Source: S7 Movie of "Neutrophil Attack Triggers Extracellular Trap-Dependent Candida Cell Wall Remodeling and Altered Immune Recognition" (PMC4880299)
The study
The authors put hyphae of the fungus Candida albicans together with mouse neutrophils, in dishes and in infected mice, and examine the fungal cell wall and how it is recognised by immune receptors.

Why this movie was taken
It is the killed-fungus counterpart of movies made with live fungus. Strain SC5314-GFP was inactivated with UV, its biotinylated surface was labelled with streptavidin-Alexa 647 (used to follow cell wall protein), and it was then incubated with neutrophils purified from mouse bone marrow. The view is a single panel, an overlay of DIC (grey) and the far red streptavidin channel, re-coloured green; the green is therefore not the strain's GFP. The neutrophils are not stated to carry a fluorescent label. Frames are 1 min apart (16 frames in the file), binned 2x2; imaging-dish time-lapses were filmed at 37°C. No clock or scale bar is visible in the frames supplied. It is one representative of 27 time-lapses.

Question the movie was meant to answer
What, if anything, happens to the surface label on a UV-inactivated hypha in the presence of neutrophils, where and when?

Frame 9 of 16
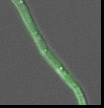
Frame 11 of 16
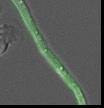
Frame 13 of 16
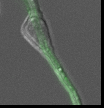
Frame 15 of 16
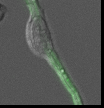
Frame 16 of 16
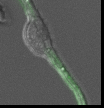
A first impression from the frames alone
A dead hypha loses its surface label almost completely and only where a neutrophil holds it. Seen: the coat is continuous at first touch (frame 12), fades under the spread cell from frame 13 and is effectively absent there by frame 16, while wall beyond both ends stays labelled. The notes put it at about 45, 15, 6 and 1% of the pre-contact level relative to free wall. Slow, even bleaching cannot give this pattern. Established: a UV-killed hypha cannot mount active remodelling, so the neutrophil alone can apparently produce the loss. Inference: the cell creates a confined zone of proteolysis or oxidation. A thin cell that stays transparent in DIC is unlikely to block nearly all far-red light, which argues further against shading.

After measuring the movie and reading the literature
White cell strips label from dead fungus
In this movie, a neutrophil wrapped on one UV-killed Candida thread makes the fluorescent surface label under it vanish within about four minutes while label beyond the cell stays, which is the result the paper itself used this movie to show and plotted for 27 time-lapses.

What is not tested comes first. The supplied movies hold one UV-killed hypha and one sustained attachment. The cell never leaves, nothing is re-stained, and no inert covering cell or knockout neutrophil is used on a stated UV-killed hypha. The pixels therefore show where and when signal is lost, not why.

What is seen is clear. In the separate far-red channel (same field), label is unchanged when the neutrophil first touches from the side in frame 12. Once the cell wraps the hypha, the core of the contact falls to 51, 18, 7.5 and about 1% in frames 13 to 16, after correction for fading of free wall. Wall above the cell stays at 0.95-1.09. The dark stretch widens to roughly the cell's outline, with graded rather than sharp edges. The final 1% is unsafe because the background is clipped to zero. The first reader's description stands.

Lamp bleaching is about 5% per frame and uniform. Shading is unlikely, since label is still visible when a cell already covers the wall and then fades, and in the paper label is low at unmasked sites even after neutrophils are lysed (Fig 2; live fungus). Two live hyphae repeat the local loss: streptavidin in S2 and Hwp1-GFP in S4.

The reader's interpretation is partly supported. That the fungus need not be active fits this hypha and the paper's 27. 'Proteolysis or oxidation' can be narrowed from the paper, not from this movie: neutrophils without three active serine proteases lose no ability to strip label, while gp91phox-/- neutrophils do so at about 48% of sites against 95%. The remaining half of sites speaks against oxidase as the sole cause. A confined zone is inference, in line with macrophage phagosomes on killed hyphae (PMC5897098). Whether protein leaves or the dye is destroyed early is open: mean Hwp1-GFP keeps about 60% when streptavidin is near 10% (Fig 1H), yet in S4 Hwp1-GFP nearly vanishes too.

Nothing here is new. The movie's title states it, the text concludes it from this movie, Fig 5C plots 27 time-lapses (about 75, 32 and 17% against 86% in controls), and Fig 5D appears to show this cell. Observation confirmed; low interest as a discovery. Re-staining UV-killed hyphae within minutes of attack would separate dye destruction from protein loss.

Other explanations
(1) Photobleaching: present, about 5% per frame, but uniform; cannot give the local fall. <1%. (2) Shading by the cell: untested by recovery. Against: signal is still about 0.5 (main, frame 13) or 0.88 (S2, frame 2) when the cell already overlies the wall and then falls further under it; gp91phox-/- cells overlie visible label (S5 Fig E); label is still absent after neutrophil lysis at unmasked sites (Fig 2A-C; live fungi, 2.5 h). Green persisting in S1 is not used: it may be neutrophil fluorescence. <3%. (3) Defocus: explains whole-frame dips, not local near-zero. 3%. (4) Dye destruction with protein left in place: for, mean Hwp1-GFP stays about 60% when streptavidin is about 10% (Fig 1H) and loss depends on oxidase; against, in S4 Hwp1-GFP itself falls to a few percent (GFP can also be oxidised, so this is not decisive) and S1 Fig legend and text report protein-loss controls (after incubation and lysis, not minutes; figure not viewable). 20% as main cause early. (5) Serine proteases: disfavoured by DPPI knockout; other proteases open. 5-10%.

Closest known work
PMC4880299 (source, opened): same finding, same movie, quantified at 27 sites. Nothing in the observation is left as new; only the along-hypha gradient is not plotted there. PMC5897098 (opened): nearest other paper; macrophages form unsealed tubular phagosomes around Candida hyphae and superoxide product collects inside, shown with killed hyphae; differs: macrophages, no surface-label loss. PMC5839695 (opened): neutrophil-like cells oxidise roGFP2 in bacteria within seconds via NOX2 and MPO; differs: bacteria, intracellular probe. PMC6067721 (opened): same group cites the source for remodelling triggered by neutrophil attack; no killed hyphae. PMC8053999 (opened): macrophage folding of hyphae; only a reference matched, no label loss.

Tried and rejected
Overlay mixing: rejected, separate channel S8 is identical. Lasting dent after the frame-3 touch: none, n=1. Large black-level offset: fit of frame 11 on frame 1 (slope 0.61, intercept +34, r 0.91) shows none, but clipped zeros make the final 1% unsafe. Damage spreading beyond the cell: edges are graded but within alignment error, so not claimed. S1 green as a shading control: rejected as ambiguous. My earlier contrast that Hwp1-GFP is spared was weakened after S4 was measured. Correction: eight literature searches were run, not seven; none gave a closer report than the source.

